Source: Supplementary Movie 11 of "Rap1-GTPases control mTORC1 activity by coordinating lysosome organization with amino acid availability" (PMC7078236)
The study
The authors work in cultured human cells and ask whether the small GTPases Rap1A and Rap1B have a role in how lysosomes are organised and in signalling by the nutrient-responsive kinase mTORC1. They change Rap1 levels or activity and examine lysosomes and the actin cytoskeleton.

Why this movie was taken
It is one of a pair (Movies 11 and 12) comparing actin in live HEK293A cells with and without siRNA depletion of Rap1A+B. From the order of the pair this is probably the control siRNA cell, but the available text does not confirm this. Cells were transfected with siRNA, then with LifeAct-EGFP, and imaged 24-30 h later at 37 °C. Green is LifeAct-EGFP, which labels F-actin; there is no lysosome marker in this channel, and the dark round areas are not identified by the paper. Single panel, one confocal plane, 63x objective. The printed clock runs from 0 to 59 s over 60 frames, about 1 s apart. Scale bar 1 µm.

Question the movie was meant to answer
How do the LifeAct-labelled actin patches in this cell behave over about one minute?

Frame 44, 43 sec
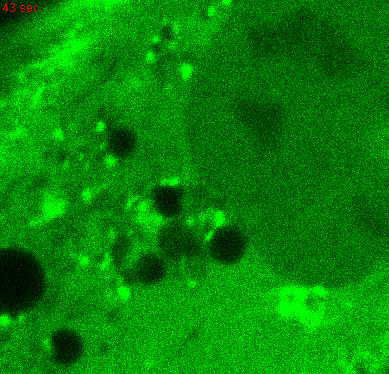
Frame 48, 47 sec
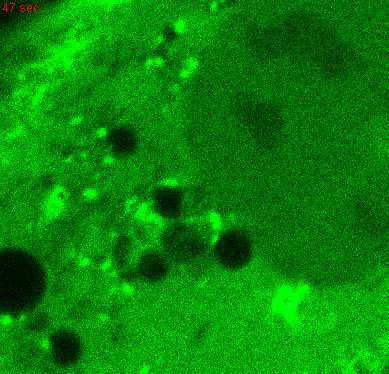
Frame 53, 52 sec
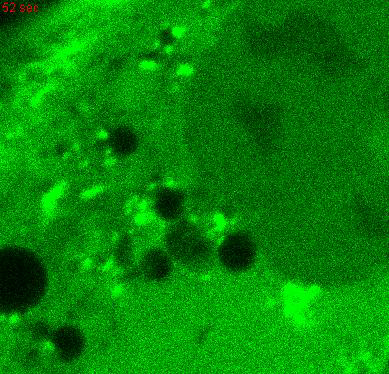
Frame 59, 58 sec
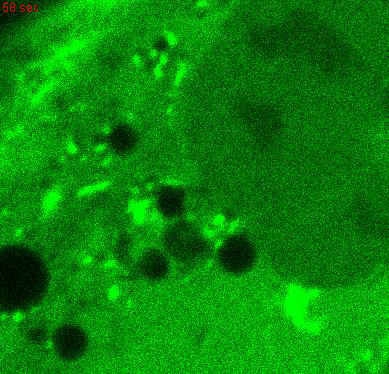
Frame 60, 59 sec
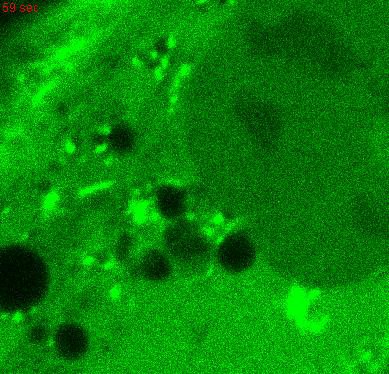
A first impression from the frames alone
A punctum steadily lengthens into a thin rod while its neighbour shortens. Seen: the smaller patch grows from a punctum at 43-47 s into a straight rod of about 2.2 µm by 59 s without evident widening. The adjacent larger patch becomes compact over the last seconds. The rate given in the notes, about 0.1 µm/s, is plausible for filament elongation. Inference: the patch may have switched from a branched cluster to bundled growth, or actin may coat an endosomal tubule being drawn out. The second possibility is not in the notes and would link the rod to cargo carriers. Rotation of a flat patch could mimic either.

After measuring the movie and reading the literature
A fluctuating actin patch stretches into a rod
In one control human cell, one patch of actin filaments shrinks to a dot and then, over about 13 seconds, reappears as a thin 2.2-2.4 µm rod along the line it had occupied before, beside an unidentified dark strip.

The tests that would settle the cause (a membrane marker, a z-stack, tagged nucleators) cannot be run on this movie. What follows concerns one patch in one control cell.

Cells carry small patches of actin filaments on internal membranes, where they help sort cargo and pinch off carriers. The source paper measures only how far such patches move. The question was whether one patch grows from a dot into a rod while its neighbour shrinks.

The lengthening is real. The patch measures about 1.05 µm in frames 46-48 and 2.2-2.4 µm in frames 57-60, while its mid-width narrows from 0.57 to 0.42 µm and its in-plane signal roughly doubles. It is not steady: most of the gain comes in a few seconds, and both ends move. Drift, splicing and bleaching do not explain it.

The first reader's starting point misleads. For the first 44 s the object is already elongated. It widens, fades, leaves a tail and is a dot for only about four frames before extending again to about the same right-hand limit. This is one phase of a fluctuation, not a one-way change of architecture. The neighbour shows no net shortening from frame 47, and the two signals are weakly related.

A dark strip flanks the patch throughout. It moves somewhat with the rod, more than a simulated static strip would appear to (trough shift 0.18 against 0.04 µm), though much of the correlation is produced by blur and one edge measure showed none. I infer, without a marker, that the actin sits on the edge of a body that excludes the probe. In the same cell a fainter bar on a clear dark vacuole also changes length.

Tipping of a uniform upright rod should dim its peak 1.7-2.8 times; the corrected ratio is about 1.1, though pixels are partly clipped. A sheet turning edge-on, or an actin-coated tubule being drawn out, remains possible. The speed cannot separate formin from Arp2/3 growth.

No equivalent event was found in the 3 other movies opened: Movie 12's one detector hit is not a rod, Movie 9 showed none in sampled frames, and the latrunculin movie lacks patches to test.

Supplementary Figure 11d shows the rod at 59 s without scoring it. Published work already describes actin extending along endosomal buds, cycling on mitochondria and forming transiently on vesicles. What remains new is one unmarked patch's collapse and re-extension within about 15 s: a new case of known organelle-actin dynamics, of modest interest.

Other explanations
1. Actin-coated endosomal tubule drawn out (~20%). For: thin, lengthening, known endosomal actin. Against: elongated form preceded the dot; both ends move; no visible cargo at a tip. No tubule marker, so not excluded.
2. Switch from branched cluster to bundled/formin growth (~10%). For: narrowing with rising signal. Against: the patch was already narrow (0.39-0.48 µm) in frames 1-5, then widened and narrowed again, so no one-way switch. No nucleator marker.
3. Rigid uniform rod tilting into plane (~5%). For: saturating length curve; in-plane total would also rise (model 1.8-3.1 times, observed about 2.3). Against: model peak should be 1.7-2.8 times brighter upright; corrected ratio about 1.1. Dot core clips in 40-60% of pixels where ~100% is expected, while other patches reach 100%. Caveat: 8-bit clipped data, assumed noise and optics.
4. Flat sheet turning edge-on, or structure entering the focal plane (~5% alone, may contribute). For: wide phase (1.14 µm) then 0.42 µm rod. No z-stack; not excluded by the peak test.
5. Drift, bleaching, splice: rejected.

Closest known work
Nearest opened: PMC9274145 (passages). Same: live actin extended along an elongated endosome bud. Differs: marked late endosomes in COS-7, coronin depletion (2.3% of actin-labelled buds in controls); passages read score extended buds, not second-scale lengthening. Left as new: only the time course of one unmarked patch collapsing and re-extending in about 15 s.
PMC5056443 (passages): LifeAct actin assembles and disassembles cyclically on mitochondria. Same: cycling on an elongated organelle. Differs: minutes, mitochondrial subpopulations.
PMC10037683 (passages): transient FMNL2 actin polymerisation on vesicles. Differs: TGFb-treated MCF10A, marked cargo.
PMC3380866 (passages): elongated WASH structures after Arp2/3 depletion were crescents on large endosomes, not tubules. Same warning applies to a line beside a dark body. Differs: WASH marker, perturbed actin.
PMC5483015 (passages): actin shells of short linear bundles, minute-long bursts. Differs: basal compartments in MCF-10A.
PMC3098849 (passages): endosomal tubules extend and split. Differs: actin rods not followed.
PMC11245118 (abstract only, not opened): INF2 actin at ER-organelle contacts.

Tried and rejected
Whole-field drift, splicing, bleaching. Steady linear elongation. Uniform rod tilting from upright. Rod-neighbour exchange. Kymograph half-maximum lengths discarded because the neighbour entered the line. Shape-only rod survey dominated by cortical fibres, not used as a rate; the tracked detector uses overlapping segments and misses at least one event, so it is not a rate either. First strip correlations (r = 0.90; r = 0.93) were confounded by the rod's own blur and replaced by the static-strip simulation. The single Movie 12 hit rejected on viewing. Literature searches gave no direct match.

